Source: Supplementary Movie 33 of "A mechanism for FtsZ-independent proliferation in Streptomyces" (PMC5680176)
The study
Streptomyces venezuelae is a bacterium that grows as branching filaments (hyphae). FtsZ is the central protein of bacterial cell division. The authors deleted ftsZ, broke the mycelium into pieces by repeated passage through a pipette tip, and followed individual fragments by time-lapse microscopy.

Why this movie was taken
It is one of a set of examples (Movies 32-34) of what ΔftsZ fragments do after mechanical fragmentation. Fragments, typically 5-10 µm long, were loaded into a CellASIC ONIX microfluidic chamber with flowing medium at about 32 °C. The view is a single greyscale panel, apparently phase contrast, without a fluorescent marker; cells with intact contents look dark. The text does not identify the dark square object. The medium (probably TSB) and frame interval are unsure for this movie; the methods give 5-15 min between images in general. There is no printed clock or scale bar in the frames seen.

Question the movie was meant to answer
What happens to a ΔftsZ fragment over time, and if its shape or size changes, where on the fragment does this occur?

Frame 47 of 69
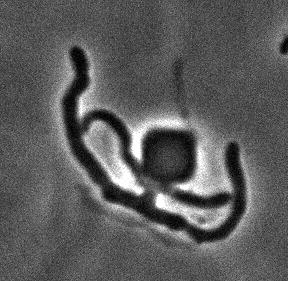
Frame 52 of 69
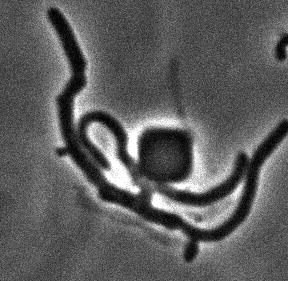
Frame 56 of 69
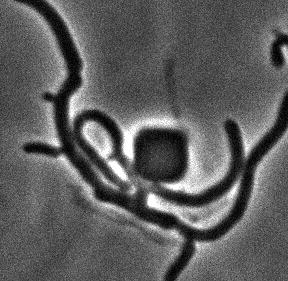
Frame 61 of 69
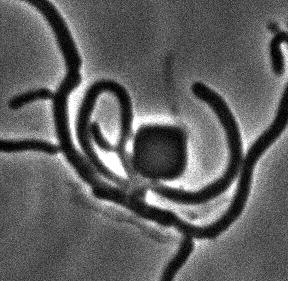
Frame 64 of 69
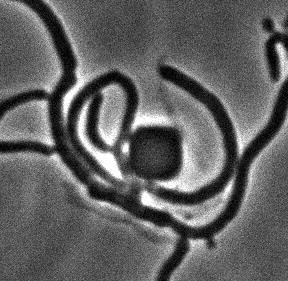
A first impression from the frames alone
Bends imposed by buckling and obstacles are followed by branches at those bends. Seen: the buckling loop is kinked beside the post, and the inner branch starts there at about 55-57. Later the loop's far end sharpens into a corner at about 64-65 and a spur is present by 67. The inner branch looked like an exception to outer-bend branching, but the kink may be locally convex toward the loop interior. Known: DivIVA prefers negatively curved membrane in other work. Inference: bending forced on already-built wall might recruit new growth sites, so crowding would feed back on branching pattern. The second corner could instead be the incipient branch itself.

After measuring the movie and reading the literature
Bacterial filaments branch on outside of bends
In a Streptomyces mutant, both new branches on a looped filament and 19 of 20 other hand-marked branches in two movies came out on the outer side of a bend, a preference already known, and the movie cannot show that pushing against neighbours causes branching.

What could not be tested comes first. Whether bending finished wall makes a branch site needs labelled hyphae shown to lack a DivIVA focus before they are bent. Movie 33 has no label, and offers one event in which buckling added bend before budding.

In the movie, a branch beside a post grows left, meets a neighbouring hypha at about frame 39-40, and its growing tip pushes the older part into a loop. Two outgrowths follow, and both (2 of 2) come from the convex side of a bend. The inner branch buds at 54-55 at the one bend convex to the loop's interior; 2-4% of loop positions are as curved in that direction. It is thus not an exception to outer-bend branching. The spur, clear by 66, arises where outward curvature was at or near the loop's maximum in traced frames from 54 on, some 50 minutes earlier. The corner at 63-64 is at least partly the bud.

Of 20 other branches here and in Movie 32, 19 were convex-sided. Of the 14 retraced 4-18 frames before budding, 13 were. Marking was by hand and unblinded, and several early curvatures were smaller. Evidence against a strict rule: one branch on a slightly concave side, two in Movie 39 from a straight part, five sites of unremarkable absolute curvature, and an outward-curved part of the loop that gave no visible branch by the end. Bends bias branching; they neither require nor guarantee it.

Buckling as cause is not shown. The kink already turned 25° at frame 38, and reached about 39° by 48. The spur's bend was probably made by the curling tip. A focus left by a curving tip would look the same. At one kink in Movie 39, DivIVA was at control level for two frames, weak for two, then strong as a branch grew. That allows late build-up, but an unseen small focus is possible and the kink's origin is unknown.

The source paper reports DivIVA at nascent branches; Fig. 4b shows the kink focus without discussing curvature. Supplementary Fig. 7 adds only regrowth sites. Richards et al. 2012, opened, already cite outer-side branching and model curvature-dependent focus splitting. The counted pattern is therefore known. What is left as new is an untested idea resting on one event.

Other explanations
Rivals 1 and 2 divide the 0.85 given to outer-bend bias.
1. Focus left by the tip as it curved (Richards model), about 0.6. For: 25° was present at frame 38 with the traced end only 25 px beyond; the spur point was built about frame 48, inferred from arc length, as the tip curled. Against: in Movie 39 DivIVA at a standing kink was at control level for two frames; a sub-threshold focus is possible.
2. Late recruitment to wall already bent, about 0.25 (by buckling specifically 0.15). For: 10-15° added at frames 40-48, before budding; late DivIVA at one standing kink in Movie 39. Against: the Movie 39 kink has unknown origin, the buckling case is one event, and the spur's bend was probably made by the tip.
3. Site set by distance or age behind the tip, bend coincidental, about 0.1. For: branches do bud well behind the tip, and the kink had 122-126 px of traced hypha beyond it at 54-55. The tip distance of the spur could not be measured, because the traces stop short. Against: 19 of 20 sidedness.
4. The corner is only the incipient bud: partly true of the spur at 63-64, false for its underlying bend, present by 54.
5. Drift, focus or tracing artefact, below 0.05: outgrowths are plain and persist, though hand marking may inflate the counts.

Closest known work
PMC3297577 (Richards et al. 2012), opened: states that outer-side branching on curved Streptomyces hyphae was already reported (its ref. 10, not opened), relates it to DivIVA on negatively curved membrane, and models curvature-dependent splitting of tip foci. Same: side of branching. Left as new: only the untested idea that bending finished wall by buckling makes a site. PMC5680176, the source, opened: DivIVA at nascent branch sites. PMC8348161 (not opened; abstract start): DivIVA and curvature. PMC4762386 (not opened; abstract start): plant lateral roots at convex sides of bends made by obstacles, an analogy. A check papers (not opened) gave no Streptomyces case in the text shown.

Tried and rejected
The first loop trace ran into the post and was discarded. In the second, frames 36 and 63 failed and were dropped, and its curvature plot was unreadable, so printed values were used. From frame 62 on the trace beside the post is less reliable. Post alignment failed for most frames before about 38; earlier history rests on raw frames. Branches were marked by hand, unblinded; some share a hypha or a bend, so the p value (4e-5) is loose. Marks up to 7 px off the trace were kept. Only 14 of the 20 were retraced earlier. Movie 34 was traced but not scored. Withdrawn from my first version: that Movie 37 supports the pattern (it was not scored), and that both loop sites budded 120-140 px behind the tip (measured for the kink only).

